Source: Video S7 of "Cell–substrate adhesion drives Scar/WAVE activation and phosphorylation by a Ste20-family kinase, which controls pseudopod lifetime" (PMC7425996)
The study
The Scar/WAVE complex promotes actin assembly at the cell edge through the Arp2/3 complex. The authors ask what phosphorylation of Scar/WAVE does, using Dictyostelium and mammalian cells.

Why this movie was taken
It compares normal and unphosphorylatable WAVE2 in mouse B16-F1 melanoma cells whose WAVE1 and WAVE2 genes were knocked out by CRISPR/Cas9. Three panels, each a different cell. Left (WAVE1/2-): knockout without added WAVE2; its green signal is probably EGFP from an empty vector, but this is not stated outright. Middle (WAVE2-WT): knockout expressing EGFP-tagged normal WAVE2. Right (WAVE2-S8/T1A): knockout expressing EGFP-WAVE2 with eight serines and one threonine changed to alanine. In the middle and right panels green reports WAVE2. Cells move randomly on laminin; AiryScan confocal microscopy. The printed clock runs 00:00 to 04:45 (apparently min:s) over 20 frames, about 15 s apart; the caption says 20 s. Scale bar 10 µm.

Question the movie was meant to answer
How do cell shape, edge behaviour and the distribution of green signal compare among the three cells over time?

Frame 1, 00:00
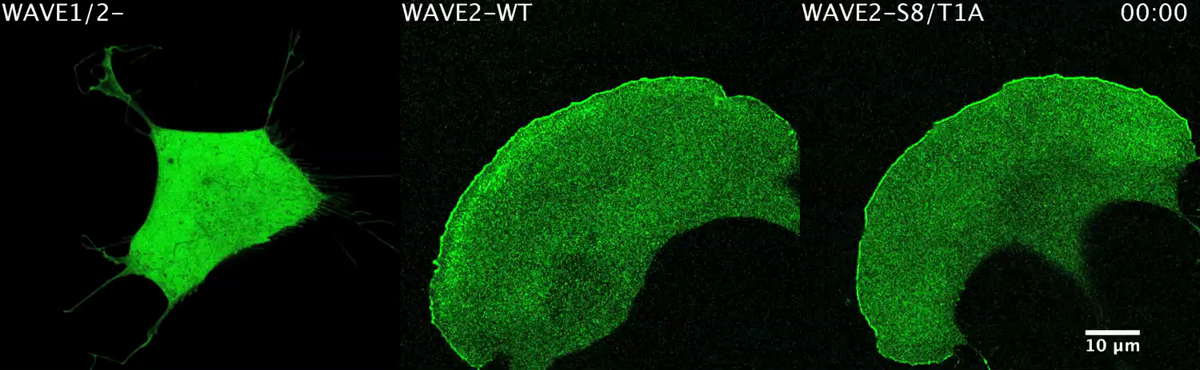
B16-F1 melanoma cells crawl on laminin by pushing out a lamellipodium, a thin sheet of branched actin. Normally, active Rac recruits and switches on the WAVE complex at the membrane, and WAVE's VCA region then makes Arp2/3 nucleate new branches against the edge. These cells lack WAVE1 and WAVE2, so the added protein tests whether WAVE2 still localizes and builds a lamellipodium when nine phosphorylation sites are changed to alanine.

Without WAVE, the knockout cell has no broad front: its margins bow inward between a few anchored corners, as expected of a contractile cortex under tension, and thin branched processes and fine spikes extend from those corners. These could be filopodia or retraction fibres; one frame cannot tell. Its signal fills the cell without marking the edge, as free EGFP would.

Both rescued cells have spread into broad fans. WAVE2-WT and WAVE2-S8/T1A each form a thin line along the convex margin, absent from the concave one, over a speckled pool that is probably cytosolic complex. The mutant therefore reaches the edge without these phosphorylations. The WT line is interrupted by a notch, where neighbouring stretches of front probably meet out of step. Whether either edge is advancing remains to be seen.

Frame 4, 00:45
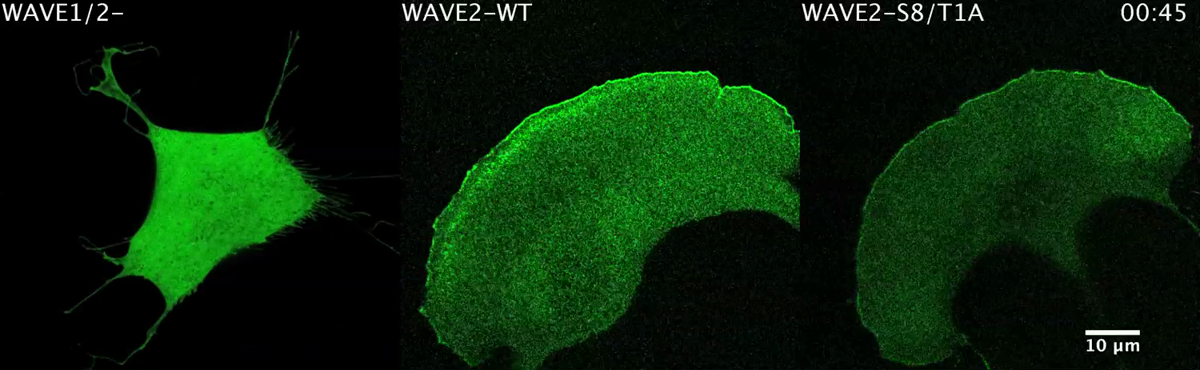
Both rescued cells are now advancing, so their WAVE2 lines mark working fronts. The WT convex edge moves outward by 1-1.5 µm in 45 s, including the stretch beyond the notch, while its concave rear shifts the same way; the mutant's upper edge gains almost 1 µm. Arp2/3-driven branching is probably pushing these margins, so the nine alanines evidently do not prevent protrusion.

The mutant's front also advances unevenly: a small step in its WAVE2 line moves about 5 µm along the margin as the edge on one side catches up. On the flank, the WAVE2-S8/T1A line is interrupted over about 5 µm by 00:30, and that stretch stops gaining ground. Both probably reflect local WAVE turnover rather than a fixed defect. The WT line is strongest on the upper front and more broken along the flank, where WAVE2 also forms a diffuse band behind the edge. The mutant's line and cytosol dim together, the cytosol slightly more, suggesting bleaching or focus drift rather than release from the membrane.

The knockout makes no sheet, but its body shifts by about 0.5 µm away from its spiky side while the tips of its processes stay put.

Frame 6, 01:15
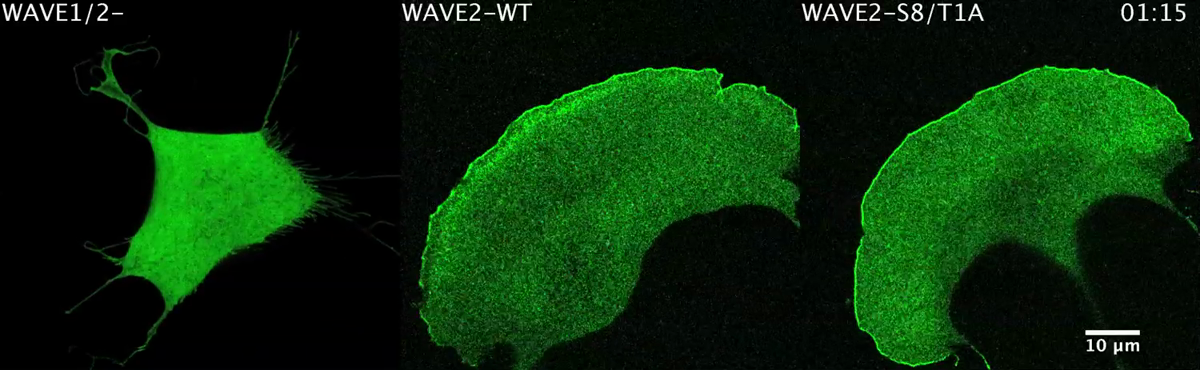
Both WAVE2 forms keep their fronts pushing, and lagging edge partly catches up. In the mutant, the step on the shoulder of the fan does not stay where it was: it becomes shallower and slides a few micrometres farther toward the top, with a nearly continuous WAVE2-S8/T1A line on both sides. The gap in the flank line, already open at 00:30, narrows to a small notch by 01:15 as line returns over much of it. Lagging edge can therefore recover without these phosphorylations, probably as active complex is recruited and Arp2/3 branching resumes.

The mutant's line and interior brighten together, abruptly between 01:00 and 01:15. Bleaching cannot reverse this way, so the earlier dimming was probably a change of focus or illumination, and the stronger line is not by itself evidence of extra recruitment.

The WT flank advances by 0.5-1 µm with its diffuse WAVE2 band still behind it, while the notch persists. Its concave rear shifts forward by a similar amount, consistent with the cell translocating rather than only spreading. The knockout body creeps about 0.25 µm farther, again making no sheet.

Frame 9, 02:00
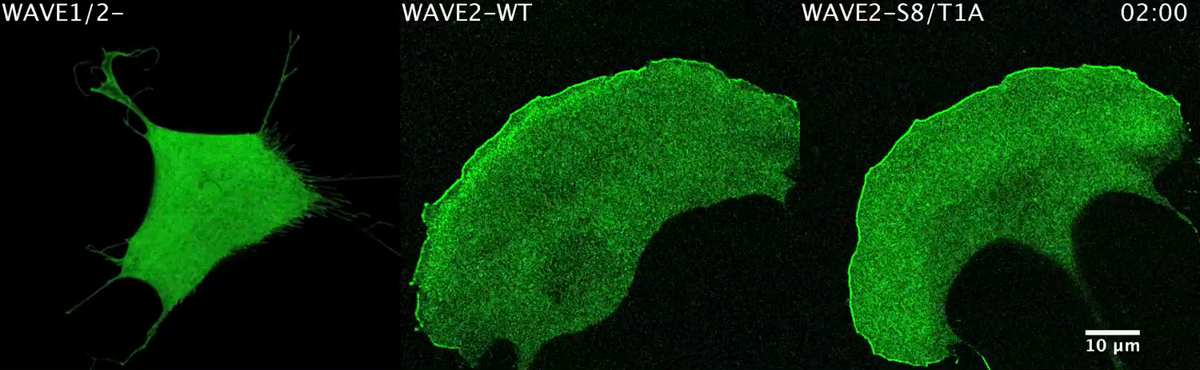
The WT front first falters beyond its notch and then repairs the gap. At 01:30-01:45 the line beyond the notch loses about a third of its WAVE2 signal and lies up to 1 µm behind its earlier position. Faint sheet-like signal lies ahead of it beside the notch and spans the gap by 01:45. This could be thin new lamellipodium still poor in WAVE2, or edge lifted out of focus. By 02:00 the notch is gone and a WAVE2 line runs across it, while the top of the fan has advanced about 1.5 µm. The lagging edge probably regained active WAVE complex and Arp2/3 branching, so the notch was a temporary fault, not a fixed barrier. On the flank, a small lobe pushes ahead by 01:30, then stays as a knob while the edge above it catches up, with WAVE2 along both, as expected if each stretch of front pushes semi-independently.

The mutant closes its flank break and advances there by nearly 1 µm, whereas the opposite tip of its fan draws in by 1-2 µm and its line there weakens. WAVE2-S8/T1A is thus not locked onto the edge.

An oval area low in WAVE2, probably the nucleus, comes and goes in the WT cell, suggesting focus drift. The knockout still makes no sheet.

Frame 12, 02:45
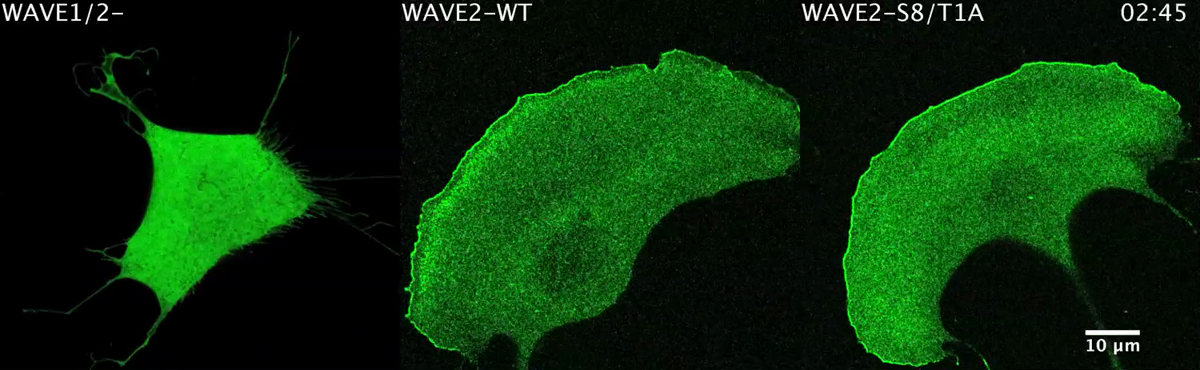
The WT cell evens out one part of its front while another falls out of step. On the flank, edge below the knob catches up by 02:30, and by 02:45 the knob has merged into a nearly continuous WAVE2 line, about 1 µm farther out. A narrow WAVE2-poor strip separates this line from the diffuse band, probably thin new lamellipodium holding little cytosol. At the top, one stretch pushes ahead of its neighbour, turning a slight step into a clear one by 02:15 and then a narrow notch. Notches therefore recur in cells with normal WAVE2. On the far side of the leading stretch, toward the fan tip, the front keeps advancing about 1.5 µm although its WAVE2 line loses nearly half its signal by 02:45, with a faint strip behind it. Thin sheet poor in WAVE2 or slight lifting of the edge could explain this. The trailing corner beside the concave rear withdraws several micrometres, probably by contraction and loss of adhesion.

The mutant's flank also advances about 1 µm and its shoulder smooths, with WAVE2-S8/T1A lining the front and the adjoining rear following.

One knockout process appears about 8 µm longer after 02:30. That is fast for filopodial growth, so an existing filament may have settled into focus. No sheet forms.

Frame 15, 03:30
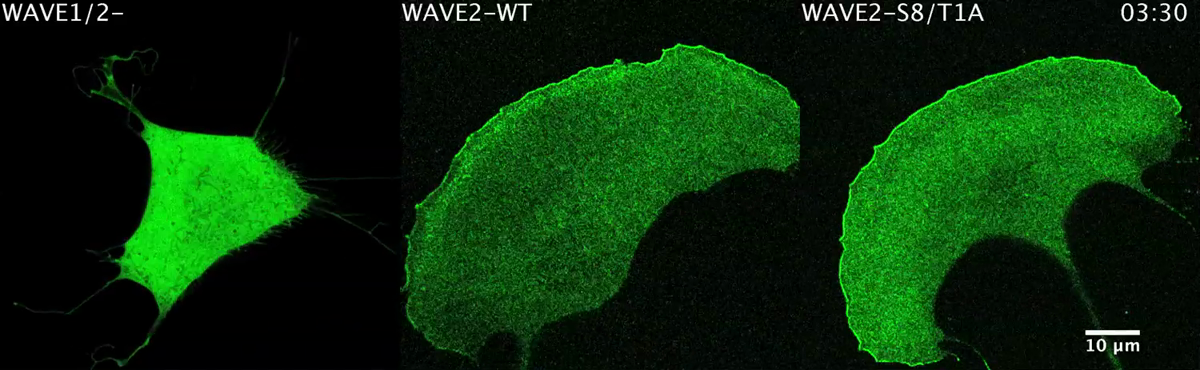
Both rescued cells keep their fronts moving, while the strength of their WAVE2 lines varies from place to place. On the WT flank, a local break opens in the line at 03:00 where two stretches meet. By 03:30 a thin, fainter line runs across much of it, and the edge has still advanced 1-2 µm. Active complex was probably lost briefly and then recruited again. The flank interior dims too and the nucleus-like oval disappears, so focus drift may account for part of the weaker line. At the top, the notch opens into a shallow step, and the edge beyond it gains a clearer WAVE2 line, suggesting that this stretch has resumed recruitment.

The mutant's flank and top also gain about 1 µm behind a nearly continuous WAVE2-S8/T1A line, which becomes slightly clearer around the fan tip where it had weakened. Its loss there was thus at least partly reversible.

The knockout still makes no sheet, but its body is not anchored: its spiky apex draws in by about 1 µm while the tips of its longer processes hold their places, as if the body were being pulled along between them. Contraction could do this. Most of the apex's apparent jump comes together with a focus change that also fades the spikes, so the speed of that step is uncertain.

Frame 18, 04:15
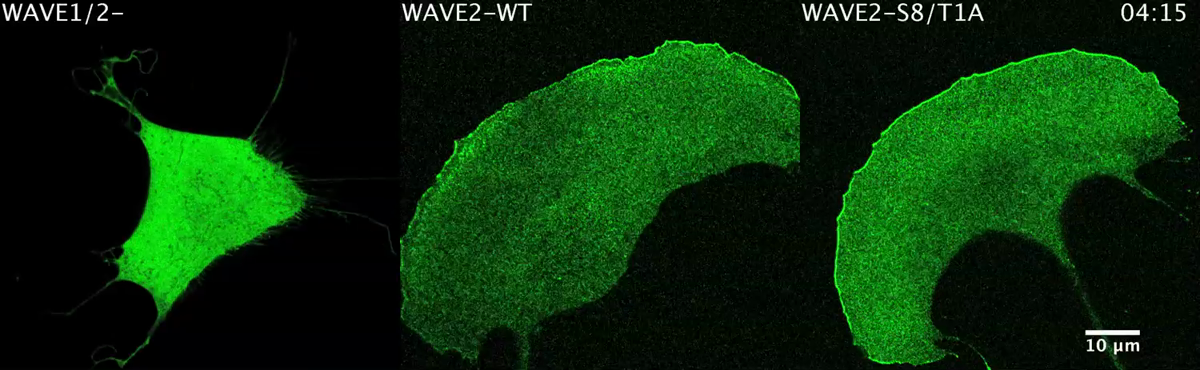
Both rescued cells keep crawling, but one part of the WT front begins to fail. On the shoulder of the fan, the edge scarcely gains after 03:45, and its WAVE2 signal falls by about a third between 03:45 and 04:15, together with the diffuse band behind it. Local loss of active complex would explain the stall, though the dimmer interior means that lifting or focus may contribute. The neighbouring flank advances as several short stretches that do not push in step. Small WAVE2-marked points there move outward with the edge, and two of them also slide a few micrometres along it. They are therefore probably shifting boundaries between stretches of lamellipodium rather than fixed anchors. Beside one, the edge becomes a sharp step at 04:00 and is still stepped at 04:15, while the WAVE2 line continues around it. At the top, the WT step becomes shallower as the lagging side catches up, again showing recovery.

The mutant's top gains about 1.2 µm and its flank up to 1 µm behind a nearly continuous WAVE2-S8/T1A line, and the concave rear follows. Near the fan tip the edge becomes scalloped, so the mutant front also pushes unevenly there.

The knockout body still makes no sheet and creeps on by about 0.5 µm; one process appears shorter from 03:45, but loss of focus is as likely as retraction.

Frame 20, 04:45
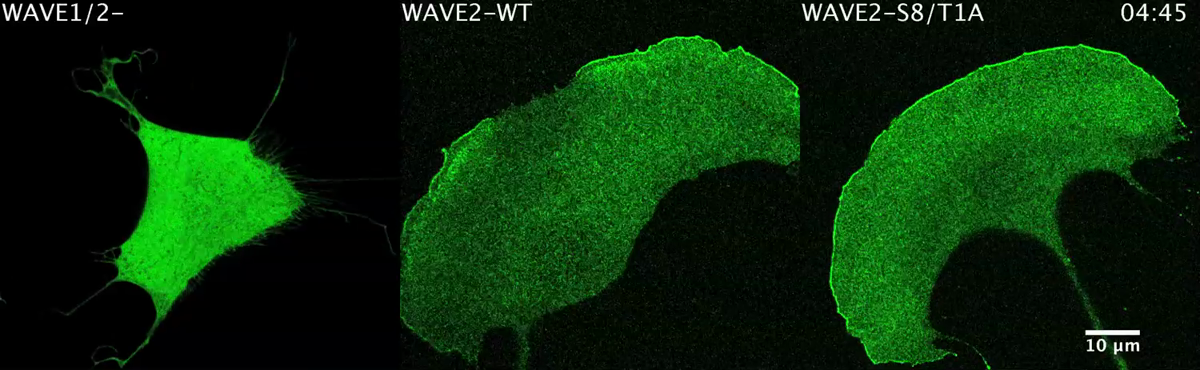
The WT cell switches off one stretch of its front while the neighbouring front keeps working. On the shoulder of the fan, a stretch of about 10 µm has lost its already weakened WAVE2 line by 04:30, and the gap widens to about 16 µm by 04:45. Its margin becomes ragged with tiny spikes and retreats by 1-1.5 µm, so the line fades before the edge gives way. The adjoining top gains 0.5-1 µm behind a sharp line, so a step forms at their boundary, and parts of the flank also advance. With active WAVE gone, Arp2/3 branching there probably can no longer outpace retrograde flow and membrane tension. Focus drift alone is unlikely because the neighbouring line stays crisp, though local lifting of the edge remains possible, as the signal just behind it has dimmed too.

The mutant advances about 1 µm with a nearly continuous WAVE2-S8/T1A line, scalloped low on the flank. The alanines therefore permit localization and protrusion, but one cell each cannot show whether its steadier front is a mutation effect. The knockout still forms no sheet, supporting the need for WAVE.

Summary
Active Rac normally recruits WAVE to the membrane, where it stimulates Arp2/3 to nucleate the branched actin that pushes a lamellipodium. The cells restored with WAVE2-WT or WAVE2-S8/T1A are fans with WAVE2 lining the convex front but not the concave rear. From 00:00 to 04:45 the top of the WT fan advances about 7.5 µm and the mutant's top and flank about 5 µm, with their rears following. The WT front works as semi-independent stretches: a notch closes by 02:00 after the front beside it falters, another opens by 02:45 and becomes shallow by 03:30, and the shoulder fades from 04:00, loses its line and retreats by 1-1.5 µm at 04:30-04:45. The mutant also opens and closes a break early on, but then keeps a more continuous line.

The knockout never forms a sheet. Its body nevertheless creeps about 3 µm: its spiky apex draws in about 4 µm and the opposite margin shifts 1.5-2 µm outward, while the process tips stay almost fixed.

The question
The movie answers it partly. Differences in shape and edge are clear in every frame: the knockout is angular with thin processes and an evenly filled interior, whereas both rescued cells are fans with WAVE2 along the advancing front (00:00, 01:15, 04:45). The nine alanines therefore do not prevent recruitment, protrusion or recovery of lagging edge. The mutant's line is more continuous than WT's: the part of the front without a clear line is typically about 5% in the mutant and 16% in WT, although the mutant reaches 18% during its dim early frames. Whether phosphorylation loss causes this remains unresolved, because each condition is one cell, expression may differ, and focus drifts. The movie measures neither phosphorylation nor Arp2/3 activity, and the knockout's signal, probably free EGFP, cannot report WAVE.

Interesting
1. The WT shoulder loses WAVE2 and then retreats as a ragged edge, over about 10 µm at 04:30 and 16 µm at 04:45, while the neighbouring front advances. Its signal fades from 04:00, before the retreat. Rac or WAVE activity may switch off locally. I am moderately confident, since the signal behind the edge dims too and local lifting is possible. Imaging WAVE2 with a Rac sensor and a membrane marker, in more cells and for longer, would test this.

2. Steps and WAVE2-marked points slide along the front in both rescued cells; one mutant step travels well over 10 µm along the shoulder between 00:30 and 02:45. They may be boundaries where one stretch recruits or catches up with another. The movement is fairly certain, the mechanism speculative. Edge kymographs with labelled Arp2/3 and actin, plus local Rac photoactivation, could show whether recruitment precedes advance.

3. The knockout body moves about 0.65 µm/min without a lamellipodium, between processes whose tips stay nearly fixed, so stage drift is unlikely. B16-F1 cells that lack lamellipodia because other WAVE-complex subunits are missing still migrate, at about 0.3-0.4 µm/min against 1.5 µm/min with lamellipodia (PMC9511706). Myosin contraction may pull the body along its anchors. I am fairly sure of the shift, but not its cause. Myosin inhibition and adhesion imaging over hours would test whether this gives real migration.

